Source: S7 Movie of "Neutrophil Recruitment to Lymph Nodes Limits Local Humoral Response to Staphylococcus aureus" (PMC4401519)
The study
The authors use intravital two-photon microscopy in mice to follow neutrophils in the inguinal lymph node after Staphylococcus aureus is injected under the skin nearby, and test whether these cells affect the node's antibody response.

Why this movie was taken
It is part of the description of the node during live infection. DsRed bone marrow chimeric mice received LAC-GFP, a GFP-expressing derivative of S. aureus USA300 (green). All blood-derived (hematopoietic) cells express dsRed (red); the authors identify neutrophils as the brightest red cells, while B cells are medium to dim red. According to the matching figure, gray is Evans blue in blood vessels and blue is collagen (second harmonic signal). Left panel: labelled 2h after infection; right panel: labelled 12h. Scale bars 50 µm; Z = 50 µm. The caption says stacks every 12 s for 60 min; the printed clocks, which start at zero in each panel, run to about 45 min, so the exact frame interval is unsure.

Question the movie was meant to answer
Where are neutrophils and bacteria in the lymph node at these two times after infection, and how do they behave?

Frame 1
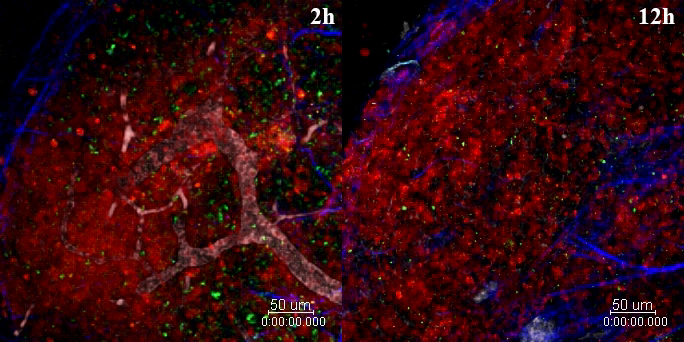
The inguinal lymph node filters lymph draining from the infected skin. Lymph enters beneath the collagen capsule, seen here by second harmonic signal at the node's edge, and percolates through sinuses lined with macrophages that trap particles. Blood supplies the cells: lymphocytes normally enter through high endothelial venules. In other studies neutrophils reach inflamed nodes by these venules or through afferent lymph (PMC8393351). B cells sit in follicles beneath the capsule, so neutrophils arriving with or after the bacteria could meet the cells that make antibody. The movie asks where neutrophils and S. aureus are early and late, and how they move.

At 2 h, S. aureus has already reached the node: GFP clusters are scattered through the tissue and densest in the darker, dsRed-poor areas beside the large vessel, possibly sinus or medullary regions where bacteria are held. Dim dsRed fills a broad area under the capsule, probably B cell follicle. Bright, rounded cells, likely neutrophils, are still few; some lie near the capsule and others gather beside the Evans blue-filled branching vessel, which fits entry from blood but does not show it.

At 12 h, medium and dim dsRed cells, possibly many of them B cells, fill the parenchyma with brighter cells among them, and GFP covers about a tenth of the area it covers in the 2 h field. Fewer bacteria is one explanation, but the two fields differ in anatomy and depth, so neither clearance nor neutrophil build-up can be read from the comparison. Motility cannot be judged yet.

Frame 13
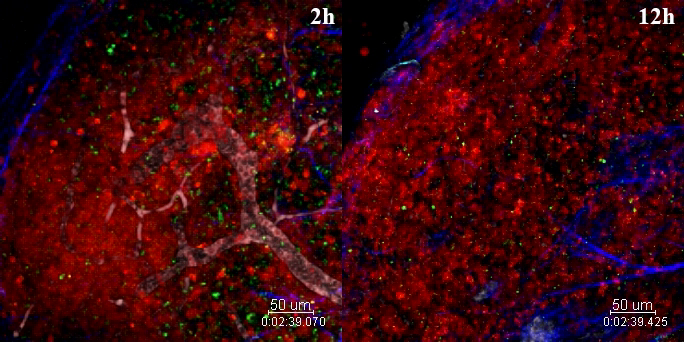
Over these first minutes, S. aureus stays held in place while some of the host cells around it shift. At 2 h, almost every GFP cluster keeps its position, including the larger ones in the dsRed-poor areas beside the vessel. Free bacteria carried in lymph would drift, so these are probably stuck to, or already inside, resident phagocytes such as sinus macrophages. The bright dsRed aggregate beside the vessel also persists and overlaps GFP, as expected if neutrophils are gathering on or engulfing bacteria, but a projection through 50 µm could also stack separate cells. Movement is clearer along the capsule, where a few bright dsRed cells change place between its collagen layers and may be crawling. No neutrophil is clearly seen leaving the blood; the upper vessel's fading Evans blue is more likely a small focal shift.

At 12 h, the dsRed cells rearrange around larger GFP spots that stay put, and some bright cells remain nearly in place. This suggests a mix of crawling and arrested cells, but the collagen also fades over these minutes, so part of the change is a shift in depth. Many of the finest specks may be noise, so they are weak evidence for bacterial numbers.

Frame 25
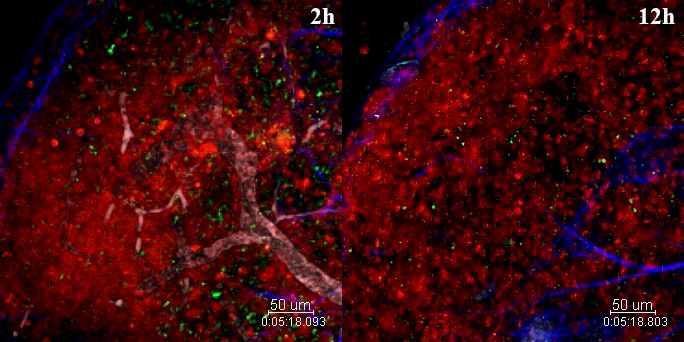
At 12 h, host cells keep rearranging around bacteria that are not being carried along. The bright dsRed group beneath the capsule loosens and dims gradually over these minutes, while deeper in the node one bright cell cluster remains almost in place and the larger GFP spots hold their positions. Neutrophils crawling apart could explain this, but changing collagen detail suggests a small focal shift, which would also dim the group and widen the dark gaps. Medium and dim dsRed cells fill much of this field and may be B cells, so a change in texture need not be neutrophil movement.

At 2 h, the bright aggregate beside the vessel persists with only small internal changes and still overlaps GFP. Cells retained around trapped S. aureus would look like this, but the dim dsRed of the probable follicle and the bright cells away from GFP are nearly as still, so contact with bacteria is not the only possible reason. The surrounding GFP clusters also stay put, which supports capture by phagocytes or matrix, though uptake and killing are not resolved.

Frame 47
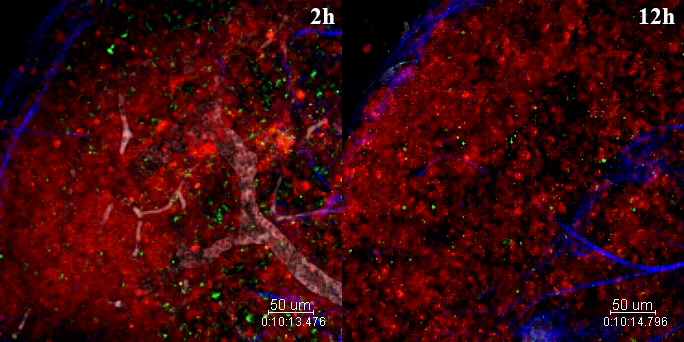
At 12 h the node holds both arrested and repositioning blood-derived cells, while the trapped S. aureus barely moves. One bright dsRed cell beside the dsRed-poor gap stays within about a cell width for the full five minutes. In other inflamed tissues, crawling neutrophils cover several µm per minute, so if this is a neutrophil, it is effectively arrested. Its dimmer neighbours change arrangement more while the collagen is now steady, so much of this is real movement. The large GFP spot beside the collagen strand holds its place, probably adherent or inside a phagocyte, and from about 7 min a bright dsRed cell comes to lie against it, a possible contact. The gap keeps its general outline, which favours a sinus or stromal region over space opened by departing cells.

At 2 h, the aggregate by the vessel persists in contact with GFP, with no obvious growth or dispersal, so this interval shows retention rather than a visible wave of recruitment. The node is not motionless, though: a bright dsRed cell, probably a neutrophil, crawls along the capsule's collagen, covering about 36 µm in 5 min. That is a normal pace for a neutrophil inside a lymph node (PMC6881817), so the stillness around the vessel is local.

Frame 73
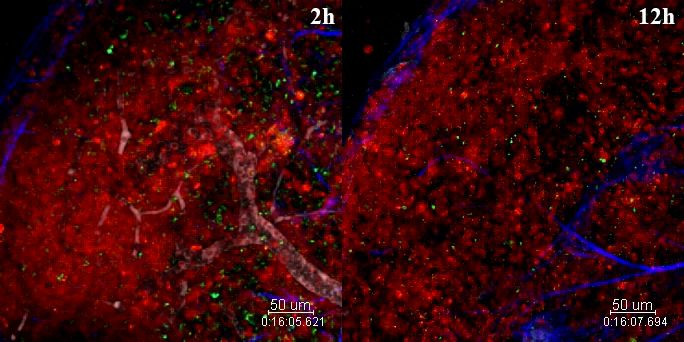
At 2 h, a blood-derived cell crawls between the probable follicle and the vessel while its neighbours stay put. A bright rounded dsRed cell appears beside the collagen fiber that enters from the capsule, slips against a stationary bright cell, stretches into a thin body and moves on toward the vessel, about 20 µm in 3 min. The change from round to elongated marks active crawling, as expected of a neutrophil; its sudden appearance may mean that it came from another depth. The aggregate beside the vessel stays on its GFP-rich site. Evans blue, which binds albumin, remains largely inside the vessels, so there is no sign of gross plasma leakage during this interval.

At 12 h, blood-derived cells keep moving past trapped S. aureus. The bright dsRed signal leaves the large GFP spot beside the collagen strand at about 12 min, and within a minute or two a bright cell sits there again. A neutrophil probing or engulfing bacteria would fit, but overlap in depth would look the same, and GFP shows no clear loss that would indicate killing. Cells bordering the dsRed-poor gap change arrangement while the gap persists, supporting a lasting tissue region.

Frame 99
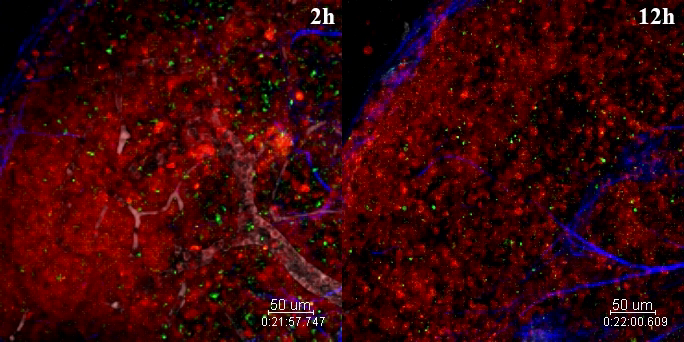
At 12 h, blood-derived cells keep moving around anchored S. aureus, and the close contact with the large GFP spot loosens. The bright dsRed signal against the spot fades within about two minutes, though weaker dsRed borders it for some minutes more, so a visiting cell or depth overlap now fits better than stable engulfment. Several brighter cells, possibly neutrophils, become prominent between this spot and the dsRed-poor gap midway through and change arrangement, yet never fill the gap. The spot keeps its GFP to the end of the interval, so the visit left no sign of bacterial destruction.

At 2 h, the aggregate beside the vessel stays with its GFP, still favouring retention. Rounded dsRed cells become clearer beneath the capsule, possibly in the subcapsular sinus, but a new collagen fiber appears there too, so a depth shift probably revealed them; recruitment is not shown.

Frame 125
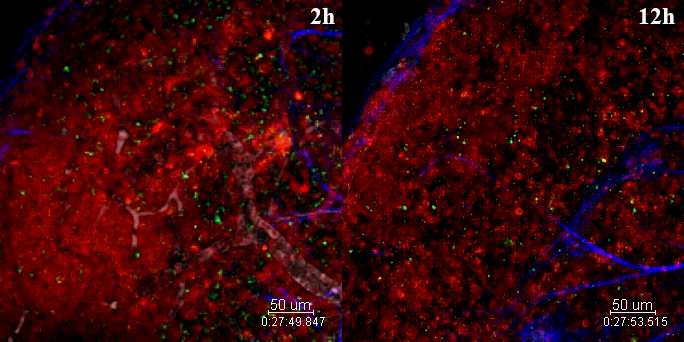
At 12 h, S. aureus is no longer only a fixed target: in the last two minutes a GFP speck inside bright dsRed signal moves past anchored GFP near the collagen branch point, about 11 µm in under 2 min. Its neighbours do not shift, so this is not drift. Bacteria carried inside or on a crawling phagocyte, probably a neutrophil, explain it best, and another movie of this study is captioned as showing neutrophils loaded with this strain. Elsewhere, bright dsRed cells between the dsRed-poor gap and the collagen keep regrouping, and I cannot tell whether the same cells return. The large GFP spot holds its place and its brightness.

At 2 h, a bright dsRed cell, probably a neutrophil, crawls from beneath the capsule and back along it, about 50 µm in 6 min. Deeper, the aggregate remains on its GFP-rich site beside the vessel, and two bright rounded cells near the neighbouring collagen barely move. These could be arrested neutrophils or resident phagocytes. The vessel junction fades as capsular fibers change, which fits focal drift better than altered blood flow.

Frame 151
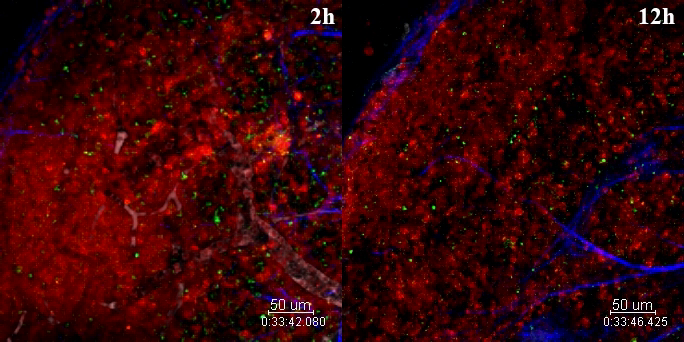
At 12 h, a blood-derived cell continues to carry S. aureus while most bacteria stay anchored. The GFP speck that began moving travels a further 20 µm in 6 min, still largely within dsRed and more slowly than before, and the GFP spot beside its path does not move. Slowing and turning are usual for a searching neutrophil, and such a cell could take bacteria to another part of the node. Nearby, an elongated bright dsRed cell advances along the edge of another dsRed-poor space at about 4 to 5 µm per minute. Single dsRed cells now appear inside the main dsRed-poor gap, which suggests that cells can enter or cross it, although slight focal drift could also reveal them. Toward the end dsRed again borders the large GFP spot, without loss of GFP. Away from the gap, the two neighbouring GFP spots below the curved fiber stay in place.

At 2 h, the aggregate stays on its GFP-rich site. Its mottling comes and goes, so I would not call it dispersal or new uptake. The two bright cells near the collagen remain in place, extending the evidence for arrest.

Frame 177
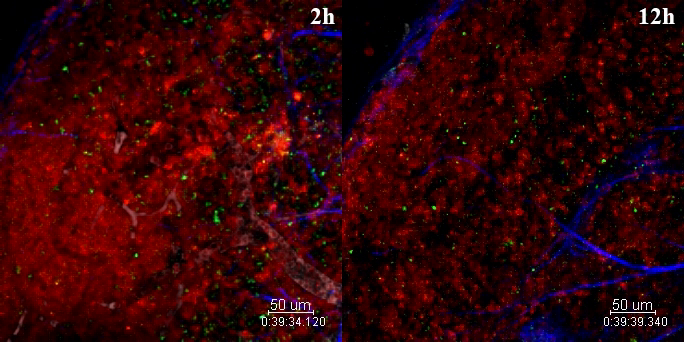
At 12 h, dsRed now stays against the large GFP spot beside the collagen throughout the interval, unlike the shorter visits before it. A phagocyte settled on the bacteria would fit, but the projection could also place a neighbouring cell above or below them, and the spot's GFP does not fall. Around it, blood-derived cells keep changing position: brighter dsRed cells, possibly neutrophils, change arrangement between the dsRed-poor gap and the collagen, and by the end several cluster on the gap's far side. Most of them are too crowded to follow as individuals, so directed migration is not shown. The small GFP group across the gap and the two neighbouring GFP spots below the curved fiber also stay in place.

At 2 h, the aggregate stays on its GFP-rich site and the two bright cells near the collagen hardly move, which extends the evidence for retention. Another bright cell is clear by the vessel junction at the end, but fading Evans blue there suggests a depth shift, so its entry from blood cannot be inferred.

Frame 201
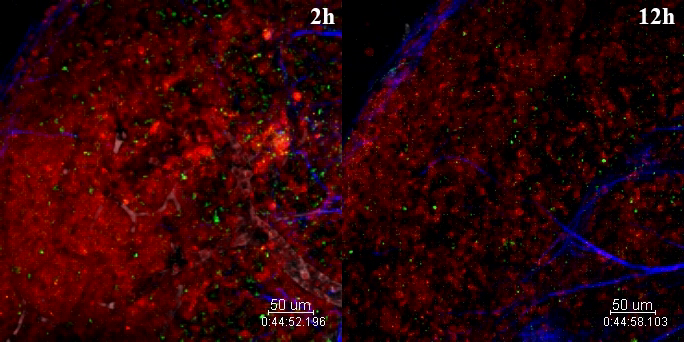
At 12 h, most S. aureus stays anchored to the end while blood-derived cells keep changing arrangement around it. Two neighbouring GFP spots below the curved collagen fiber and the small GFP group deeper in the node hold their places. The large GFP spot beside the collagen keeps both its GFP and its dsRed neighbour, which favours a sustained contact over a passing cell. Bright dsRed cells, possibly neutrophils, still regroup between the dsRed-poor gap and the collagen, without clear net direction. By the end dsRed is dimmer across much of the field, including the likely B cells, so a depth or signal change explains the wider dark spaces better than cells leaving.

At 2 h, the aggregate remains on its GFP-rich site and the two bright cells near the collagen stay put, so retention lasts throughout the recording. GFP here has fallen by more than 40% since the start, but most of that loss came while collagen and Evans blue were fading too. Over these last minutes the view is steadier and the GFP clusters stay in place, with only a slight loss of signal, so the fall is better explained by drift in depth than by clearance.

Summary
The lymph node filters lymph-borne bacteria, and its blood vessels can supply responding leukocytes. At 2 h, S. aureus had already reached the node: GFP clusters lay scattered through the tissue, densest in dsRed-poor areas near the large vessel and sparser in the probable B cell follicle. Over any five minutes most clusters held their places, as expected if phagocytes or matrix had captured them. A bright dsRed aggregate, probably neutrophils, stayed on a GFP-rich site beside the vessel, and two bright single cells near collagen barely moved. Most of the surrounding dsRed was also still, but bright cells crawled along the capsule and one slipped past the follicle edge at 13 to 16 min.

At 12 h, medium and dim dsRed cells, probably including B cells, filled much of the node, with brighter cells among them, and far more cells changed place than at 2 h. Most GFP spots stayed anchored, but from about 26 to 34 min one GFP speck travelled about 30 µm together with dsRed. dsRed visited the large GFP spot for minutes at a time, then stayed beside it from about 33 min to the end. Focal drift explains much of the vessel fading and the fall in GFP at 2 h, so recruitment, exit and killing were not shown.

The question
Partly. At 2 h, bacteria lie mainly outside the probable follicle, and likely neutrophils gather beside the vessel, one group overlapping GFP; the 0:00, 21:57 and 44:52 frames show that group retained. The motile bright cells are mostly along the capsule, at up to 7 to 9 µm per minute (5:18 to 10:13 and 21:57 to 27:49). At 12 h, bright cells are spread among the probable B cells, where they could meet them, and many crawl, one probably carrying bacteria (26 to 34 min). Crowding prevents tracking of most cells, and depth overlap makes contact time uncertain. Because the fields differ in anatomy and brightness is the only neutrophil marker, the movie does not establish a change in neutrophil or bacterial numbers, entry from blood, or uptake.

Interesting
1. At 2 h nearly all dsRed is still, including the probable follicle and a second bright group beside the vessel with little visible GFP. Stillness is therefore not tied to bacteria. The cells could be arrested by inflammation, be resident phagocytes, or, in the follicle, be packed too evenly for movement to show. Confidence is high for the pattern, low for the cause. Test: label Ly6G, F4/80 and sparse transferred B cells, and track each.

2. Most S. aureus avoids the probable follicle at 2 h, where GFP covers roughly four to ten times less area than in the dsRed-poor regions. Sinus or medullary macrophages may hold it away from B cells. Confidence is moderate for the pattern, low for the mechanism. Test: label LYVE-1, CD169 and B220, then repeat after macrophage depletion.

3. Rounded, pale-edged outlines mark the large 2 h vessel, clearest at 5:18 and 44:52. They could be plump endothelium of a high endothelial venule, or blood cells excluding Evans blue, some perhaps adherent. Confidence is low. Test: label PNAd and Ly6G, and image the lumen faster, with and without integrin or selectin blockade.

4. The moving GFP at 12 h suggests that neutrophils redistribute captured bacteria within the node. Confidence is moderate for joint movement, low for cell identity. Test: label Ly6G and follow GFP-positive cells in thinner stacks.

